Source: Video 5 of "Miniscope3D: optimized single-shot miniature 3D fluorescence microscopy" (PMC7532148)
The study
The authors build a miniature fluorescence microscope in which a mask of microlenses with different focal lengths, placed at the objective's aperture stop, encodes a 3D sample into one 2D camera image. The volume is then computed from each image, assuming that the fluorescence is sparse.

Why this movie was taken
It is one of several recordings of moving living samples. It shows freely swimming tardigrades (species not stated) stained with SYBR green, a fluorescent nucleic-acid dye. Left: raw camera data in grey; each point of the sample makes a pattern of many spots, so this is not a direct picture of the animal. Right: 3D reconstruction in a wireframe box; colours from black through purple and orange to pale yellow appear to show increasing intensity (no colour key given). Recordings were made at a maximum of 40 frames per second; the exact rate and duration of this movie, the box dimensions and the scale are not given, and there is no clock or scale bar.

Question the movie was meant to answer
What can be seen of a freely moving animal's shape, position and movement in 3D when each volume is computed from a single camera image?

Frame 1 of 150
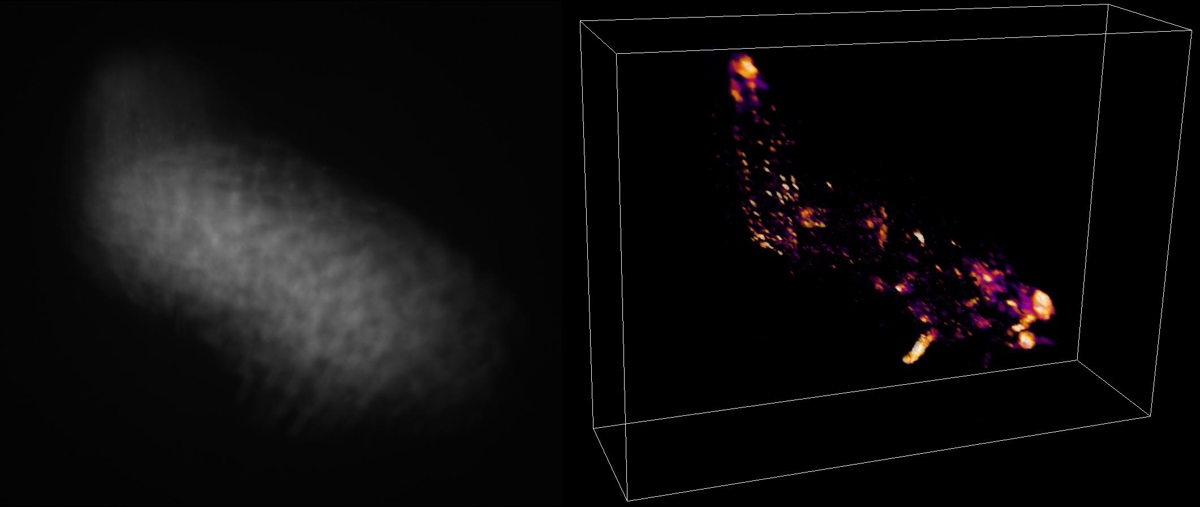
The animal is a tardigrade, a soft-bodied, eight-legged invertebrate well under a millimetre long in most species. From other work, its fluid-filled body cavity, enclosed by a flexible cuticle, acts as a hydrostatic skeleton. Small muscles anchored to the cuticle pull against that pressure to bend the trunk and retract the stubby, clawed legs. The first three leg pairs are the main walking legs; the hind pair is thought to serve mainly for grasping, although in Hypsibius exemplaris it also steps (PMC11410187). A tardigrade suspended in water therefore tends to bend and paddle with little purchase. SYBR green binds nucleic acids, so cell nuclei should be the main source of signal, though RNA, gut contents or adhering microbes could add to it. The experiment asks whether posture and limb movement can be followed in depth, one volume per exposure.

Here the tardigrade holds its trunk sharply flexed: one section stands at a steep angle to the longer remainder. A strongly stained short rod projecting from the trunk is probably a leg, and two rounded bright masses at the nearby end may be other legs or terminal tissue. Head and tail cannot yet be told apart. Scattered puncta at the bend may be nuclei, but the sparsity assumption can break diffuse staining into dots, so gaps need not mean missing tissue. Movement cannot be judged from one frame.

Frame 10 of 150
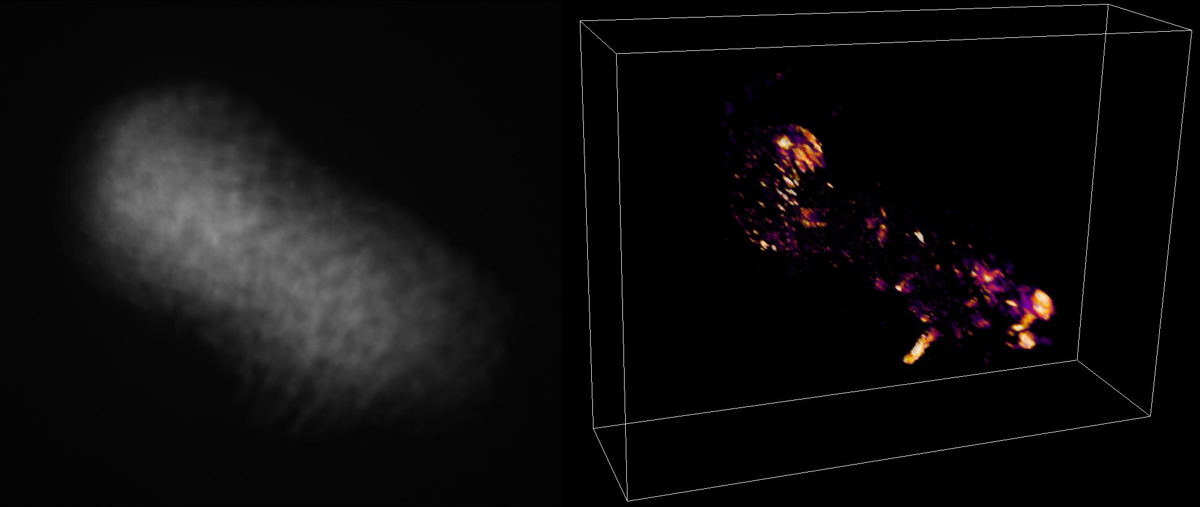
The tardigrade swings one end of its body while holding the rest still. The free, brightly stained tip first draws down toward the bend, then loses its distinct signal for several frames, and reappears on the inner side of the bend, leaving the animal more tightly curled. The rod-like probable leg and the bright masses at the opposite end barely move, so this is local bending rather than drift of the whole animal.

Longitudinal muscles on the inner side of the curve are probably shortening against the pressurised body fluid. Tardigrades are known to lack circular body-wall muscles, so fluid pressure and opposing muscles would later re-extend the trunk. The tip most likely swung through depth, which would foreshorten it, though some telescoping is possible; its temporary loss may be a reconstruction failure. The bend's puncta stay nearly in place, some outlining the trunk, as expected for epidermal nuclei. A quiet opposite end would fit hind-leg anchorage and a searching head, but neither is established.

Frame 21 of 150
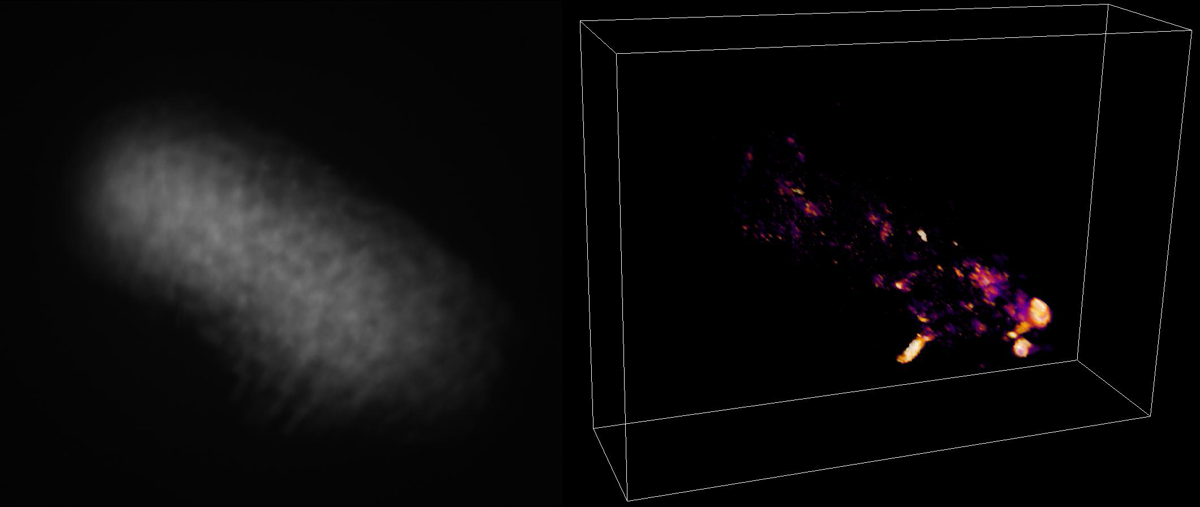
The tardigrade curls its free end slightly further, swings the tip back out of the curl, and at the very end begins to pivot its whole trunk. The stained tip edges along the inner side of the bend until about frame 13, retreats over the next two frames and is gone by frame 16, leaving a rounded, dotted outline. The raw light pattern loses its bulge on that side and becomes a straighter band, so real movement is likely, probably a swing through depth. Whether the trunk is re-extending or folding behind itself is unclear.

The rear and mid-trunk hold still until about frame 19. Then the terminal masses start toward the leg side while the mid-trunk moves the opposite way, a turn of a few degrees by the end. The loop dims to faint traces in that same last frame although plenty of raw light remains, so the near-empty reconstruction need not mean missing tissue.

The loop's dots keep their arrangement while the animal pauses and are lost when it moves. Nuclei in the surface epidermis could behave this way, but so could diffuse stain that the reconstruction breaks up in the same way for the same pose.

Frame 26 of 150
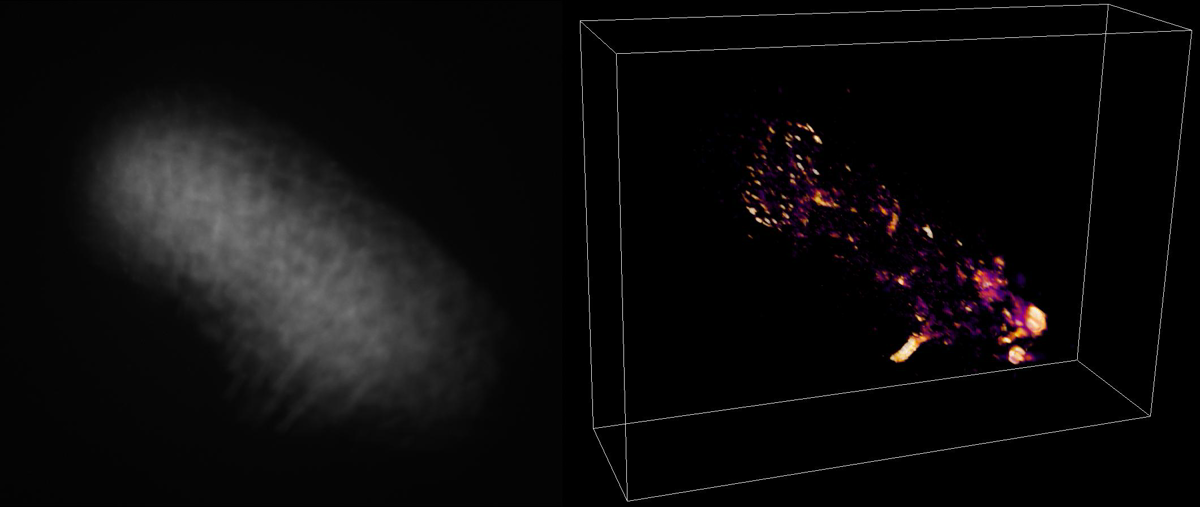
The tardigrade is pivoting its trunk as nearly one piece, by about 9 degrees since frame 20. The two terminal masses swing toward the leg side while the mid-trunk spots and the blunt free end swing the other way, about a point close to the base of the probable leg. The landmarks keep their spacing and the leg tilts with the trunk, so this is a turn of the body and not a flexion along its length. The raw pattern tilts in the same sense. The leg keeps its rod shape, so no separate stepping stroke is visible.

A turn needs something to push against. Unseen legs may be working against a surface, or the free end may be sweeping through depth against water drag. Water flow or movement of the chamber cannot be excluded, because nothing outside the animal is visible for reference.

The rounded outline of the free end returns, dims and brightens again, carried along with the turn while its raw light barely changes. This supports a reconstruction limit rather than tissue loss. The stained tip does not reappear, so the end may be straightening or folded in depth.

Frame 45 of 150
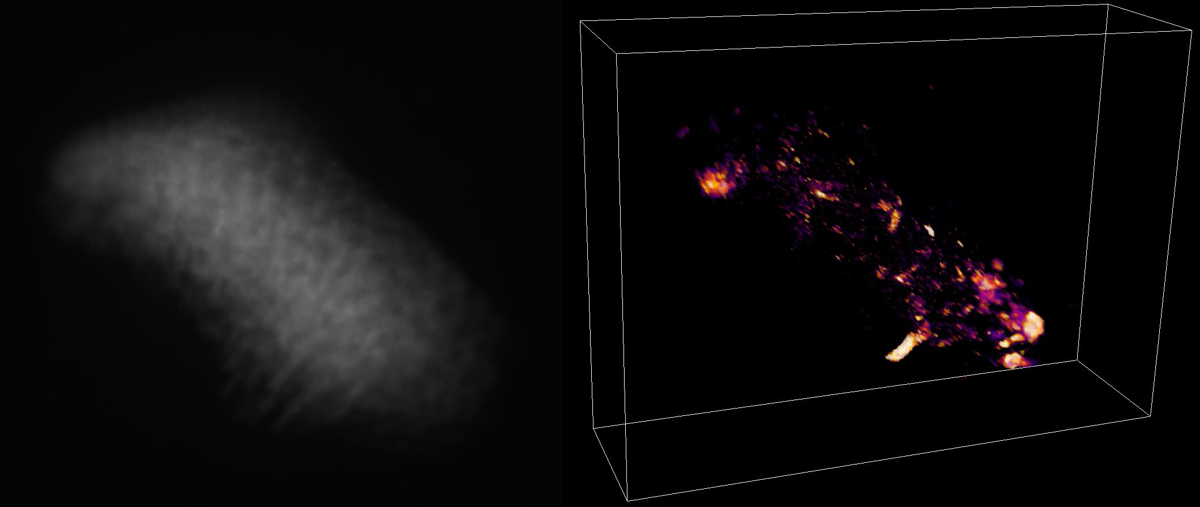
The tardigrade completes its trunk pivot and then unfolds its free end, swinging it outward. The turn runs on to about frame 32, some 14 degrees in all, carrying the terminal masses sideways by about half the probable leg's visible length; the mid-trunk then swings back by about 2 degrees. The free end keeps its rounded, dotted outline meanwhile. From about frame 36 a compact, strongly stained spot, probably the tip seen in the opening frames, forms at the edge on the leg side, stays there briefly, and moves quickly out beyond the old outline in the last three frames. The raw pattern also gains a tapering extension there, curved toward the leg side, so the animal itself has moved.

The blunt end was probably folded or pointed through depth before this. Muscles opposite the fold probably shortened while those inside relaxed, with pressurised body fluid helping to push the end out; some telescopic extension could contribute.

During the quick final reach the probable leg and terminal masses stay in place. The animal is therefore reaching from a steady rear, held by a grip or by drag, which fits a searching head without proving it.

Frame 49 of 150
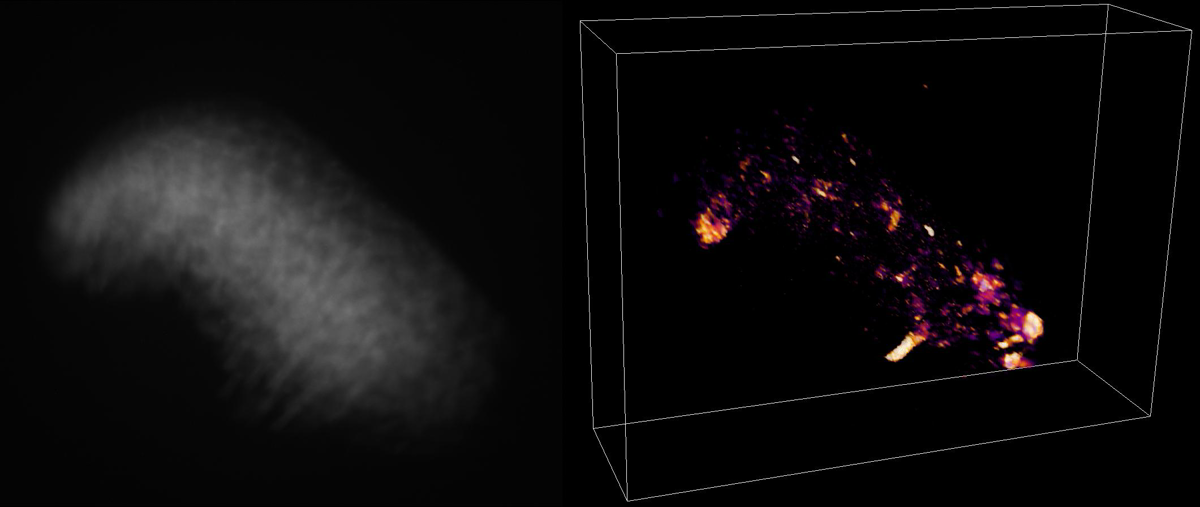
The tardigrade now turns its reach into a flexion, curling the extended end back toward the side bearing the probable leg. The stained tip moves steadily along a short arc, fastest at first and then slowing, and the raw pattern deepens its hollow on that side while the opposite side rounds out. The bend is confined to the free third: mid-trunk landmarks, the probable leg and the terminal masses stay essentially fixed.

Longitudinal muscles on the leg side are probably shortening locally, with the opposing muscles yielding and body fluid keeping the trunk plump rather than buckled. Because tardigrade legs are ventrolateral, this could be a ventral or a sideways bend.

Unlike in the earlier swings, the tip stays visible throughout, so this motion probably lies mostly across the view rather than through depth. Extension followed by flexion over a still rear strengthens the searching-head reading. The tip's dense stain could be closely packed head nuclei, including the brain, but no mouth or eye is resolved to confirm it.

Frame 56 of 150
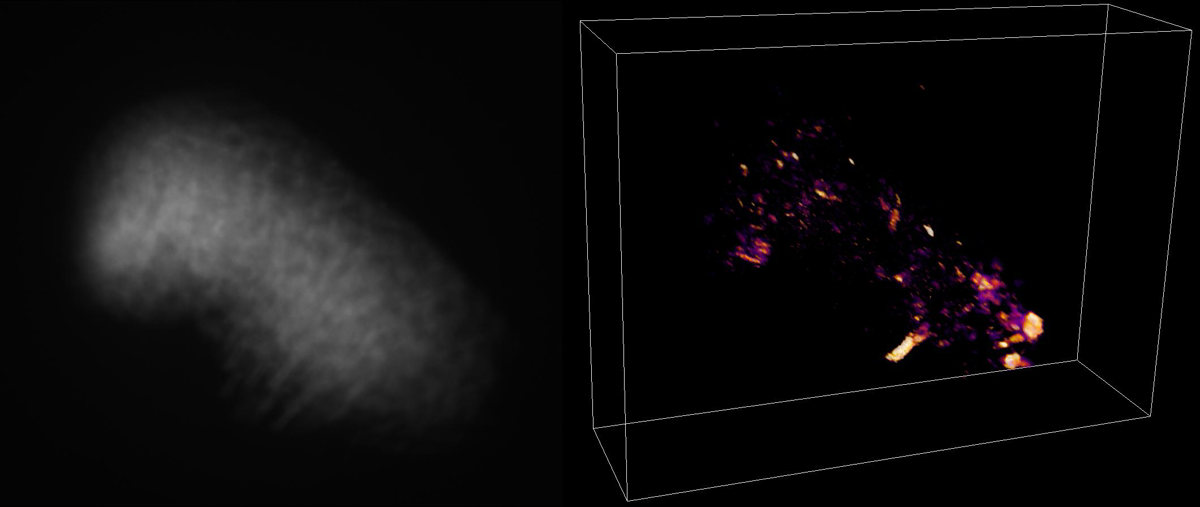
The tardigrade deepens the bend and then draws its free end back toward the trunk. The stained tip first stalls, with a tiny outward shift, then curls further toward the leg side, slows, and finally jumps inward. That last movement points more toward the trunk than around the earlier arc. The raw pattern agrees: its tapered end becomes shorter, blunter and brighter, with a hooked inner edge.

Leg-side longitudinal muscles are probably still shortening. The final step could add retraction, with muscles on several sides contracting together and displaced body fluid swelling the end, or the tip could be turning through depth and appearing foreshortened. The tip's signal flares and fades from frame to frame, so its final dimness does not decide between these.

The mid-trunk, probable leg and terminal masses again stay fixed. Reaching, pausing and withdrawing in bursts fits a searching head working from a steady rear, though anchorage remains unproven.

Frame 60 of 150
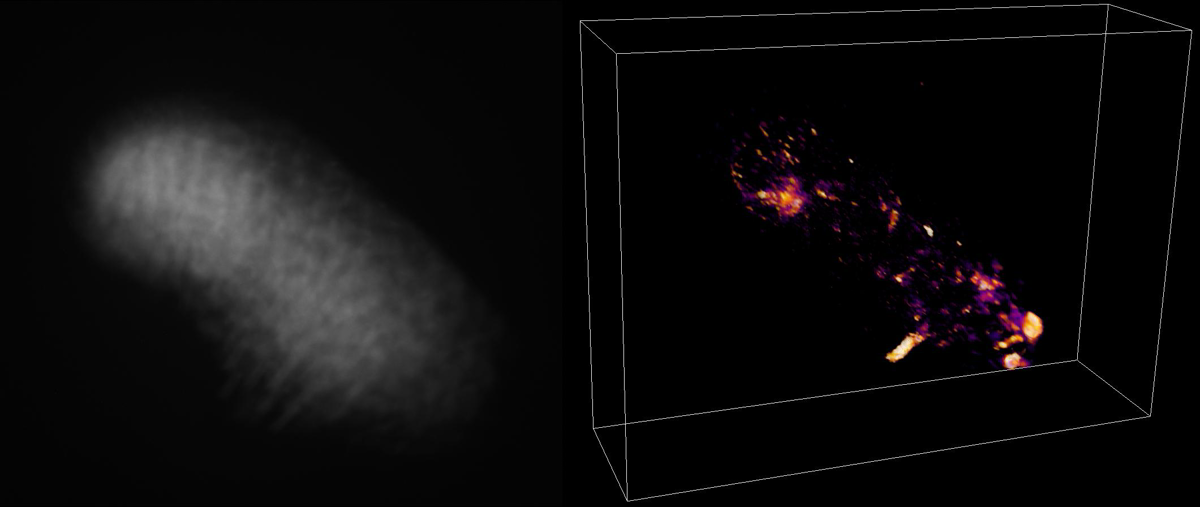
The tardigrade briefly releases its curl, then brings its free end back in a faster, sustained sweep, leaving a blunt, rounded profile. The stained tip first rebounds slightly outward, hesitates, then moves toward the trunk and away from the leg side in larger steps, ending inside a reappearing dotted outline. The raw pattern loses its hooked end and much of its hollow, so the posture has really changed.

The tip cuts inward instead of retracing its outward arc, so simple straightening is unlikely. The end is probably turning through depth and being seen more nearly end-on, much like the blunt posture before its earlier unfolding; longitudinal muscles on another side could redirect it as the leg-side muscles relax. Partial retraction remains possible. The rebound means the inward jump in my last note was a brief twitch, not the start of steady withdrawal.

The mid-trunk, probable leg and terminal masses stay still, so the animal redirects only its front or free third, consistent with searching.

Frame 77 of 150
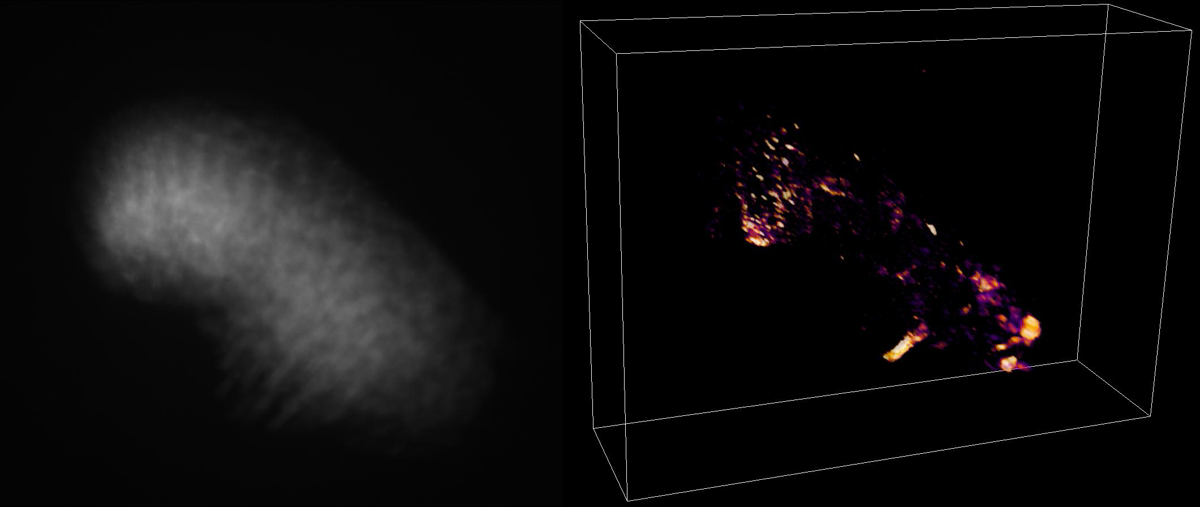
The tardigrade finishes drawing its free end inward, then reverses and curls it back toward the probable-leg side. The stained tip first moves deeper inside the blunt outline, flares, then dims as it edges back. It next swings quickly to the leg-side edge, pauses there, and finally creeps farther that way. The raw pattern broadens and loses its hollow at the deepest withdrawal, then regains a rounded, hooked end, so the posture really changes.

Leg-side longitudinal muscles probably shorten again in a quick burst, then hold tension against the body fluid while the tip pauses. The tip stays close to the trunk, so this is a compact curl or a swing through depth, not another long reach.

Several dots keep their arrangement during the pause, so some may mark real stained sources, possibly epidermal nuclei. The probable leg barely moves and the terminal masses shift only slightly, so the legs show no stepping while the trunk redirects the free end.

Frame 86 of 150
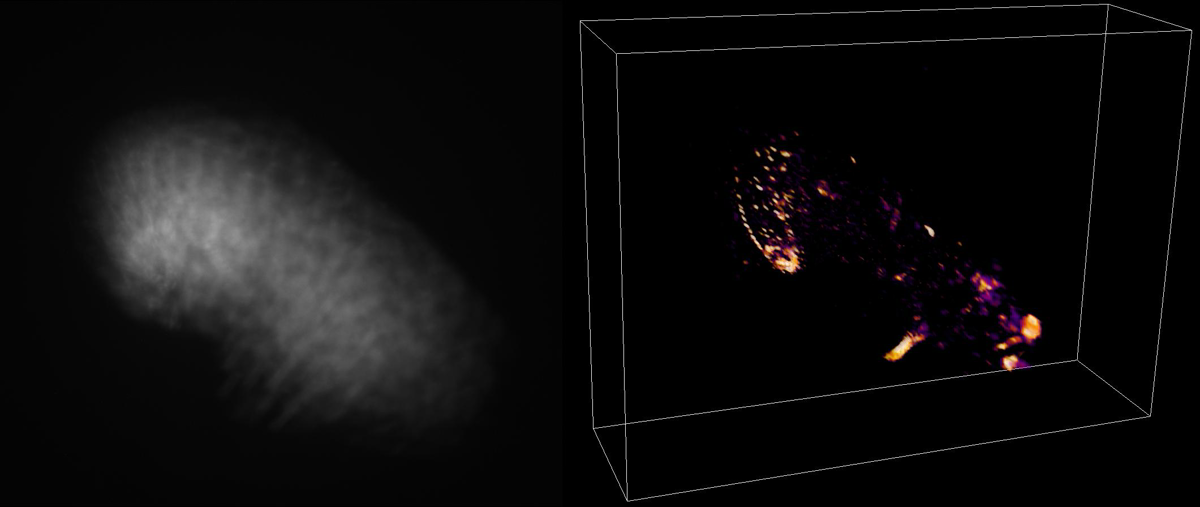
The tardigrade continues the leg-side curl, first as a slow creep and then as a quick inward tuck. For most of the interval the stained tip edges toward the leg side with almost no sideways travel. In the last few frames it sweeps across toward the trunk, dimming midway and brightening as it arrives. The raw pattern's hooked end becomes fuller and rounder, so the tuck is real movement.

Leg-side longitudinal muscles probably shorten gradually, then more muscle fibres join in a brief burst. The outer edge bows smoothly into the tip, with no visible buckling, as expected of cuticle kept taut by body fluid. A turn through depth could also contribute, and the dimming could reflect that or motion during the exposure.

A beaded row now follows this outer edge. It may be epidermal nuclei, but a continuous stained edge could be broken into similar beads. The mid-trunk, probable leg and terminal masses stay in place, so this is again a movement of the free end alone, without stepping.

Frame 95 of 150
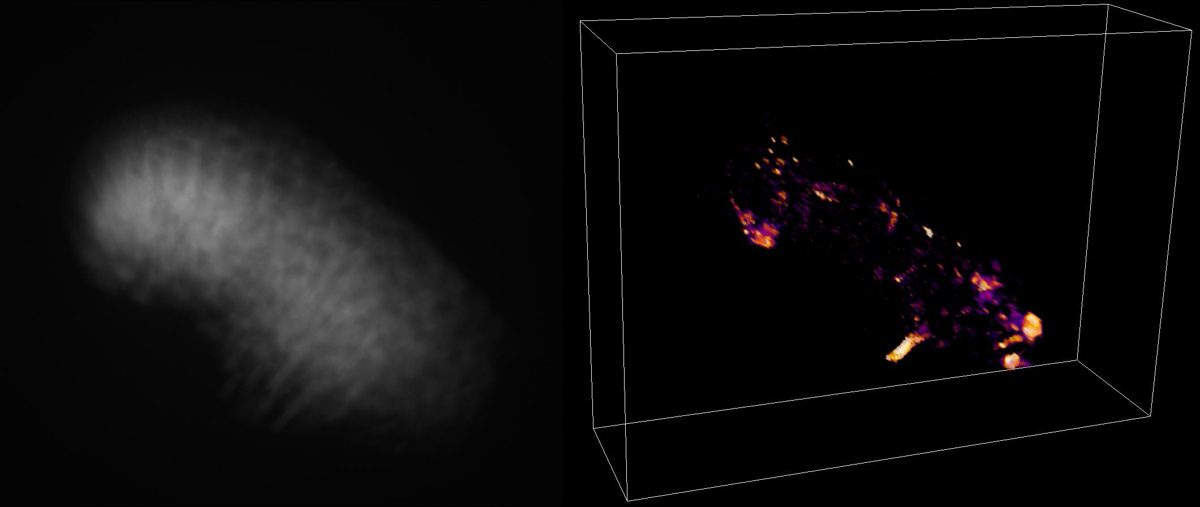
The tardigrade releases its tight curl in two steps separated by a hold. The stained tip first draws back quickly from the leg side, then rests within a blunt, rounded outline for several frames. Finally it shifts slightly outward and toward the leg side, reappearing as a compact mass. The raw pattern loses its full hook and its leg-side hollow opens, so the release is real.

Leg-side longitudinal muscles are probably relaxing while opposing muscles and pressurised body fluid re-extend the bend. The blunt phase again suggests the end pointing partly through depth, though brief retraction could look similar. The pause implies muscle tension and fluid pressure near balance.

The dotted outline holds its pattern through the pause, then largely fades as the tip moves, although the raw light there stays strong. That weakens the idea that the beaded edge is a reliable row of nuclei. The mid-trunk, probable leg and terminal masses remain fixed, so the animal still repositions only its free end.

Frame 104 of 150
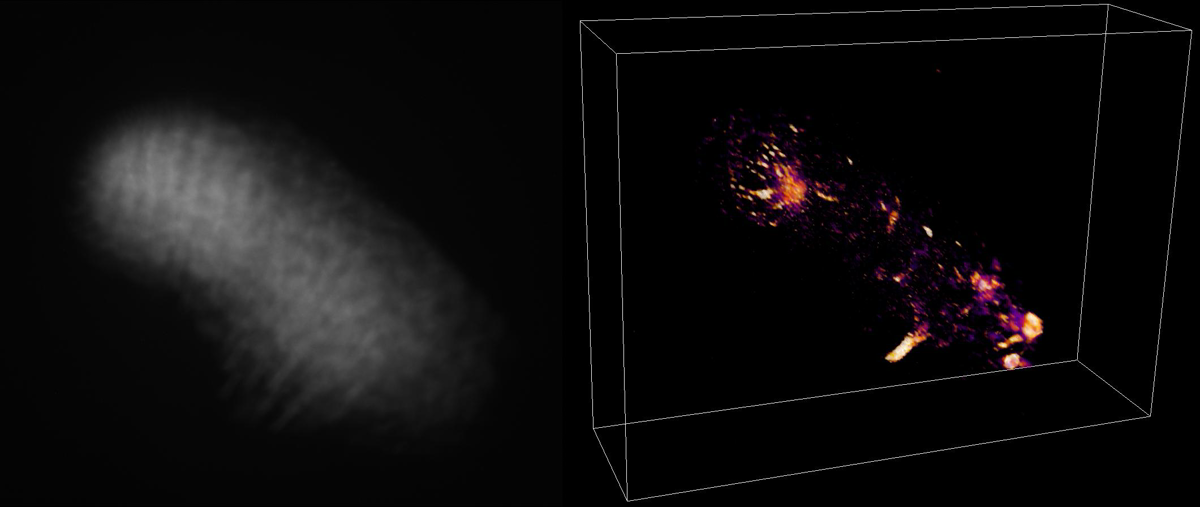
The tardigrade pulls its free end in and then steers it around a small loop, without reaching outward again. The stained tip moves quickly toward the trunk, slows, dips to the leg side, then swings back out and away from that side, ending as a diffuse mass within a ring of dots and streaks. The raw pattern loses its hook, broadens toward the leg side, then narrows to a smoother, straighter band, so the posture really changes.

Because the path curves back instead of retracing itself, longitudinal muscles on different sides are probably shortening in turn, pivoting the end against the body fluid. The tip is probably now pointing partly through depth; partial retraction, or an internal mass such as head tissue sliding beneath the cuticle, could look similar.

Several outer-bend dots hold their places while the tip moves, so some may mark real tissue nearer the pivot. The mid-trunk, probable leg and terminal masses stay still, extending the searching-like pattern without stepping.

